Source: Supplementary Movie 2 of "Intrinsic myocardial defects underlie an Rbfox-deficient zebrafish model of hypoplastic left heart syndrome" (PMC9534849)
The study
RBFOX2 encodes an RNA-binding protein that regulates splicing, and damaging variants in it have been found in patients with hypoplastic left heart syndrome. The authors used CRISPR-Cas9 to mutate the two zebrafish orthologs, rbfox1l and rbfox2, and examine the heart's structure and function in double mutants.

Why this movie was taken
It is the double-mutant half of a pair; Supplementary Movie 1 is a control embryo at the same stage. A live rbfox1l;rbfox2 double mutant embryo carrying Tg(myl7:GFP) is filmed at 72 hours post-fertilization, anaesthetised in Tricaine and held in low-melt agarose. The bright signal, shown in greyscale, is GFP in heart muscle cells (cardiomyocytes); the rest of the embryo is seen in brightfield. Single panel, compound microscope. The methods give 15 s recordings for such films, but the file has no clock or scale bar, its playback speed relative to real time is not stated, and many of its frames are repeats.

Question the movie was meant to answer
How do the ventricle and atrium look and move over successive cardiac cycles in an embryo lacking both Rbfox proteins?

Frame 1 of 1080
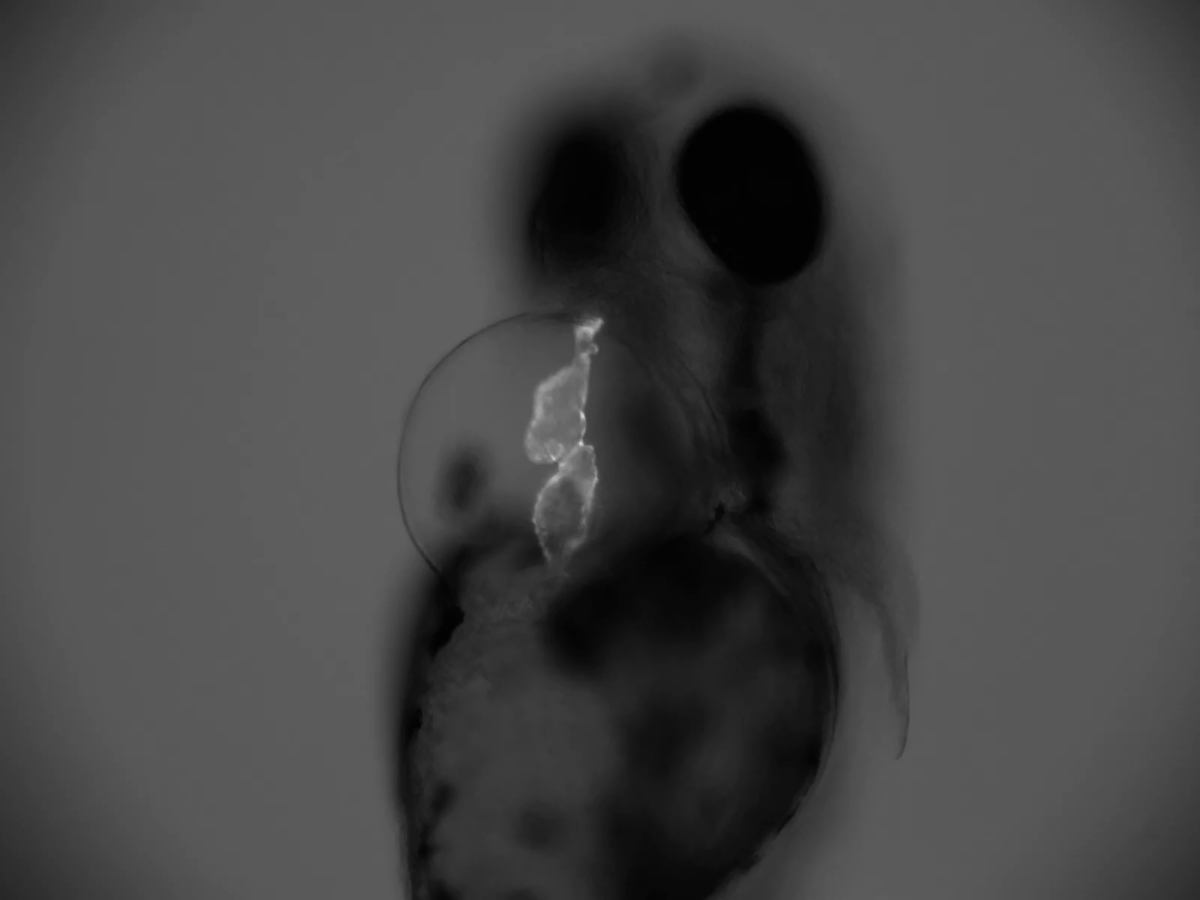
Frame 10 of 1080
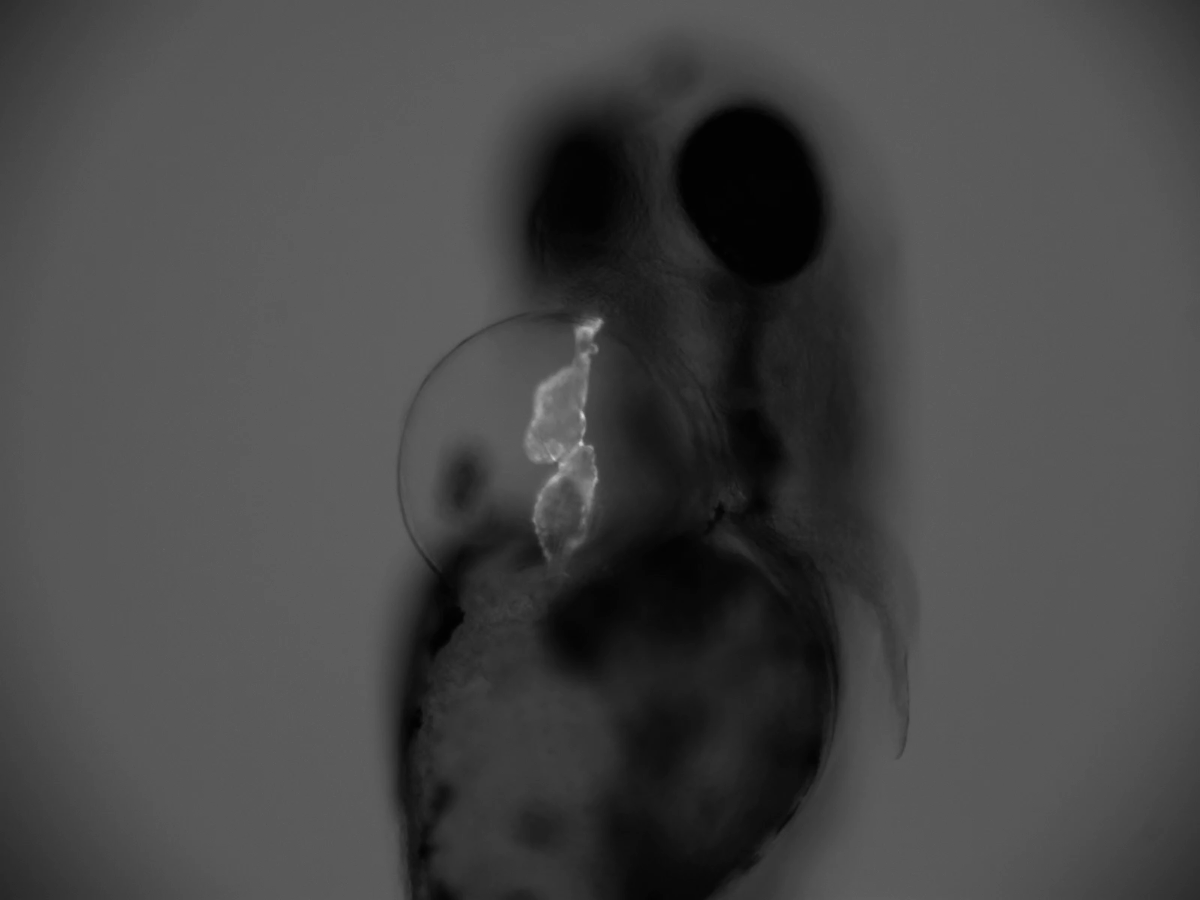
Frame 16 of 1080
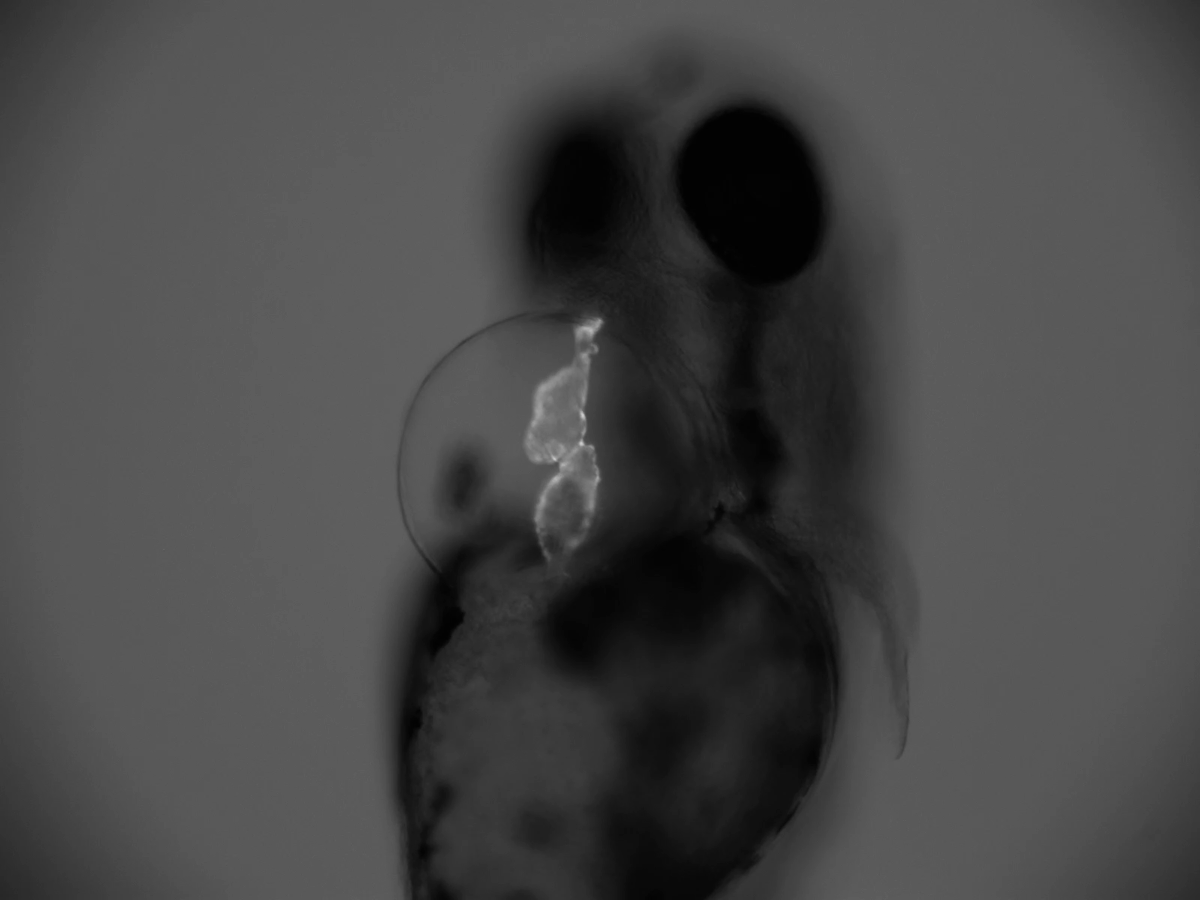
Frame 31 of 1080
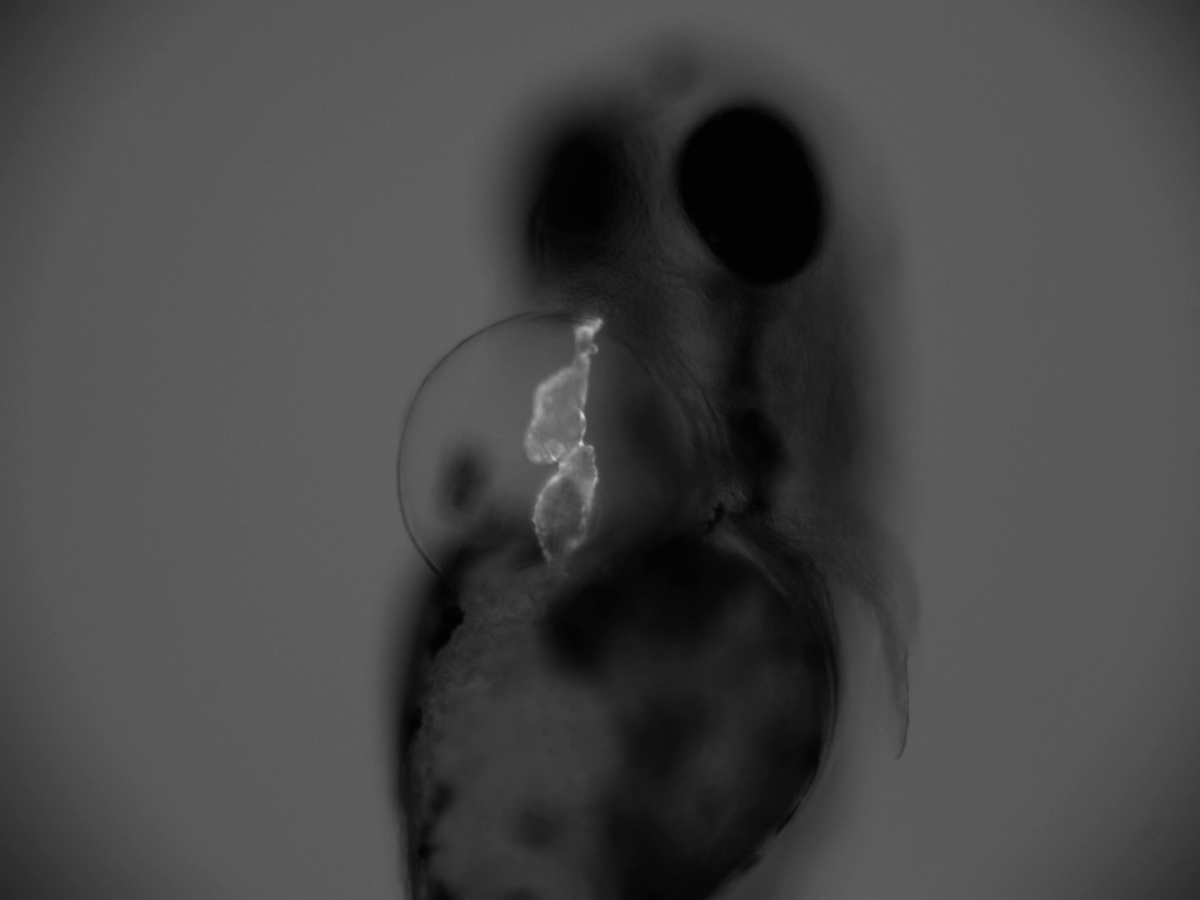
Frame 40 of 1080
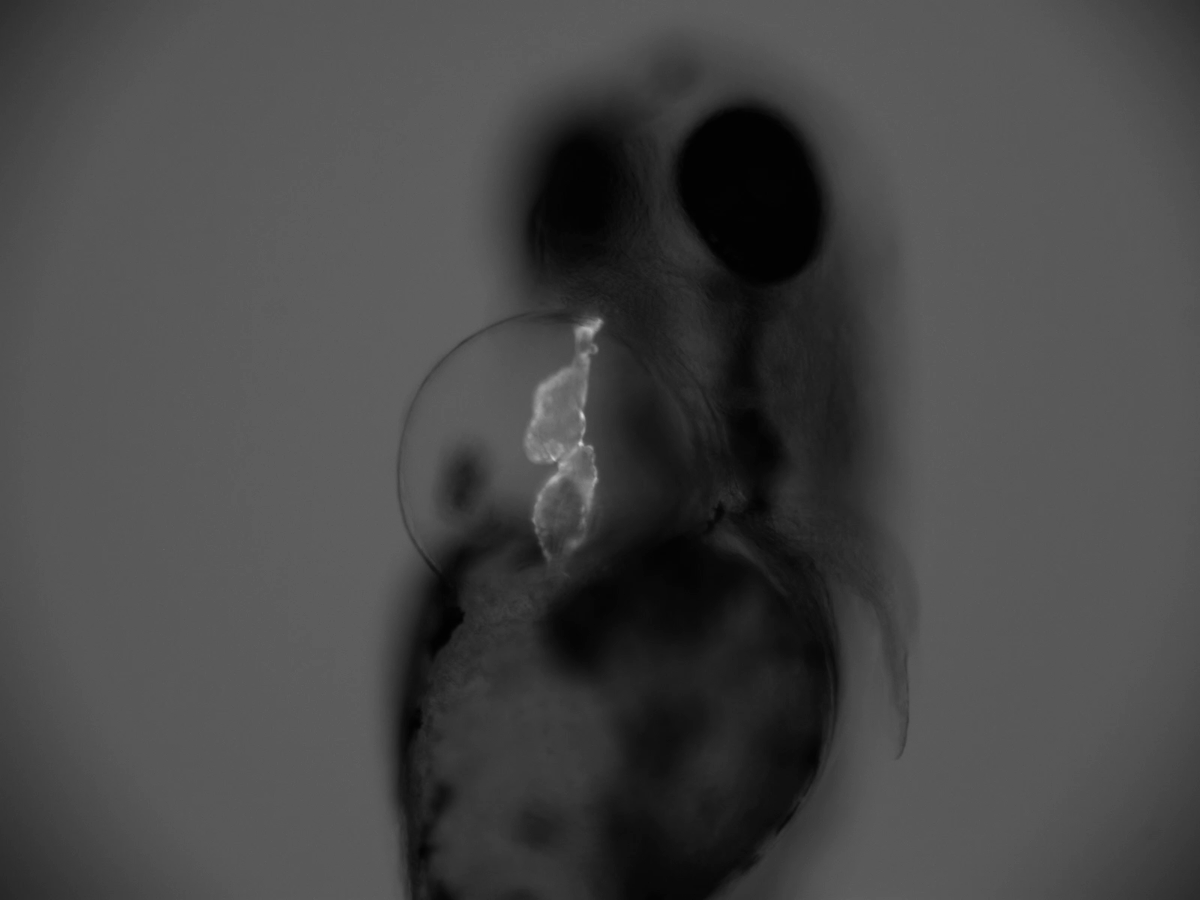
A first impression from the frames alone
The two chambers differ: the atrium keeps a regular residual beat while the ventricle shows no resolvable beat. Seen: the atrial walls shift in every cycle (about 43 frames, roughly 25 cycles). The ventricle keeps its outline and only its waist end follows. Both chambers carry strong myl7:GFP. Established: the ventricle normally contracts shortly after the atrium, driven through the atrioventricular canal. Inference: a general loss of contractility need not spare one chamber. The difference could reflect a ventricle-selective need for Rbfox splicing, excitation blocked at the narrow canal, or a ventricle too empty to move visibly. A ventricle-weighted failure would be relevant to the hypoplastic left heart link, but one embryo cannot establish it.

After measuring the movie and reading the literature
Mutant atrium rocks each beat; neither chamber squeezes
In one zebrafish embryo lacking both Rbfox proteins, the atrium shifts sideways in all 25 beats filmed while the ventricle is only faintly moved, but neither chamber visibly squeezes, so the difference does not show that the atrium still pumps.

Limits first: this is one mutant embryo in one focal plane, with about 3.3 images per beat. There is no second mutant film and no electrical or calcium record. Cause is therefore untested.

What is seen is a real difference in displacement. The atrium shifts sideways in 25 of 25 beats. The ventricle's waist end follows in 25 of 25, mid-ventricle in 19 of 25, and the outflow tract, the local null, in 12 of 25. Wall motion at the beat frequency is 0.58 px in the atrium and 0.08 px over the headward ventricle. So the ventricle is not motionless, only faintly moved.

The word "beat" needs correcting. A pumping chamber should narrow, but at mid-chamber both atrial walls shift the same way by one to two pixels. Projected area changes by 0.33% (atrium) and 0.45% (ventricle) by affine fit, and by 0.55% and 0.46% by outline. Planted uniform changes of 1-2% were recovered. The control ventricle contracts plainly.

Several measurements go against a pure sway. The lower atrium widens by 2.66%, just over its noise maximum; atrial sharpness cycles by 9.2%, against a noise maximum of 5.5%; atrial width and length change slightly in opposition. Some deformation, perhaps towards or away from the viewer, is likely. The ventricle's motion fades away from the atrium and is timed slightly later, which suits passive tugging, but that order reverses if the rhythm is aliased.

The movement gap does not show that the ventricle depends more on Rbfox. From such films the source paper plots fractional area change of about 5% in both chambers across embryos, close to the first reader's own refuting result. Myofibrils fail to assemble, enough to explain near-stillness without block. At 48 hpf the ventricle still ejected about 22%. One-chamber failure is known in kind, since each zebrafish chamber needs its own myosin.

What is left as new is small: in one embryo, a regular rhythm rocks the atrium and faintly moves the ventricle while neither changes its outline much. The likely reading is weak atrial activity bending a slack tube (about 60%). Out-of-plane atrial contraction, block and selective failure remain open. Fast three-dimensional imaging with a calcium or voltage reporter in several mutants would decide.

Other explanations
1. Atrium contracts mainly out of plane while the ventricle does not (~12%). For: atrial sharpness cycle 9.2%, lower-row widening. Against: in-plane area changes under 1%. Not excluded.
2. Ventricle-selective contractile failure from loss of Rbfox (~6%). For: ~7-fold displacement gap. Against: the paper plots equal small residual area change in both chambers.
3. Excitation blocked at the atrioventricular canal (~7%). For: no ventricular narrowing after the atrial shift. Against: unassembled sarcomeres suffice; 48 hpf mutant ventricles have systole and diastole. No electrical data.
4. Ventricle too empty or tethered to move (~10%). For: outflow end is still. Against: a ~50-58 px wide sac in which a planted 1% change is seen.
5. Sampling, drift or codec artefact (<5%). Drift removed; 6-8 images per phase bin; outflow tract null 12 of 25 against atrium 25 of 25. Aliasing affects rate and lag, not the amplitudes.

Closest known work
PMC9534849 (opened, source paper; nearest): same mutants and film type, both chambers near zero area change. Left as new: only that, in one embryo, the atrium is displaced sideways each beat with the ventricle faintly following.
PMC7912383 (opened in part): vmhc and amhc are required for contractility of their respective chambers, so one-chamber failure is a known kind in zebrafish. Differs: chamber myosins, not a splicing factor lost from both chambers.
PMC4971515 (title and abstract only): Rbfox2 impaired in HLHS right ventricles.
The earlier Rbfox morpholino study (the paper's ref. 15) was not found and so not checked.

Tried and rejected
Otsu area (5.3% atrium) set aside as brightness-sensitive in favour of wall edges and affine fit, checked with planted uniform changes only; a local constriction was not planted. Looked for a separate ventricular beat: the phase-0.52 component is near the floor, and width varies 0.107 px, widest next to the atrial shift; none claimed, though permutation tests show that small width change is not chance. Off-frequency floors close to the beat are inflated by leakage; both means and maxima are given. Tried to fix the alias from the control's chamber order: its thresholded area and atrial border both cycle, but an edge jump leaves the order ambiguous.

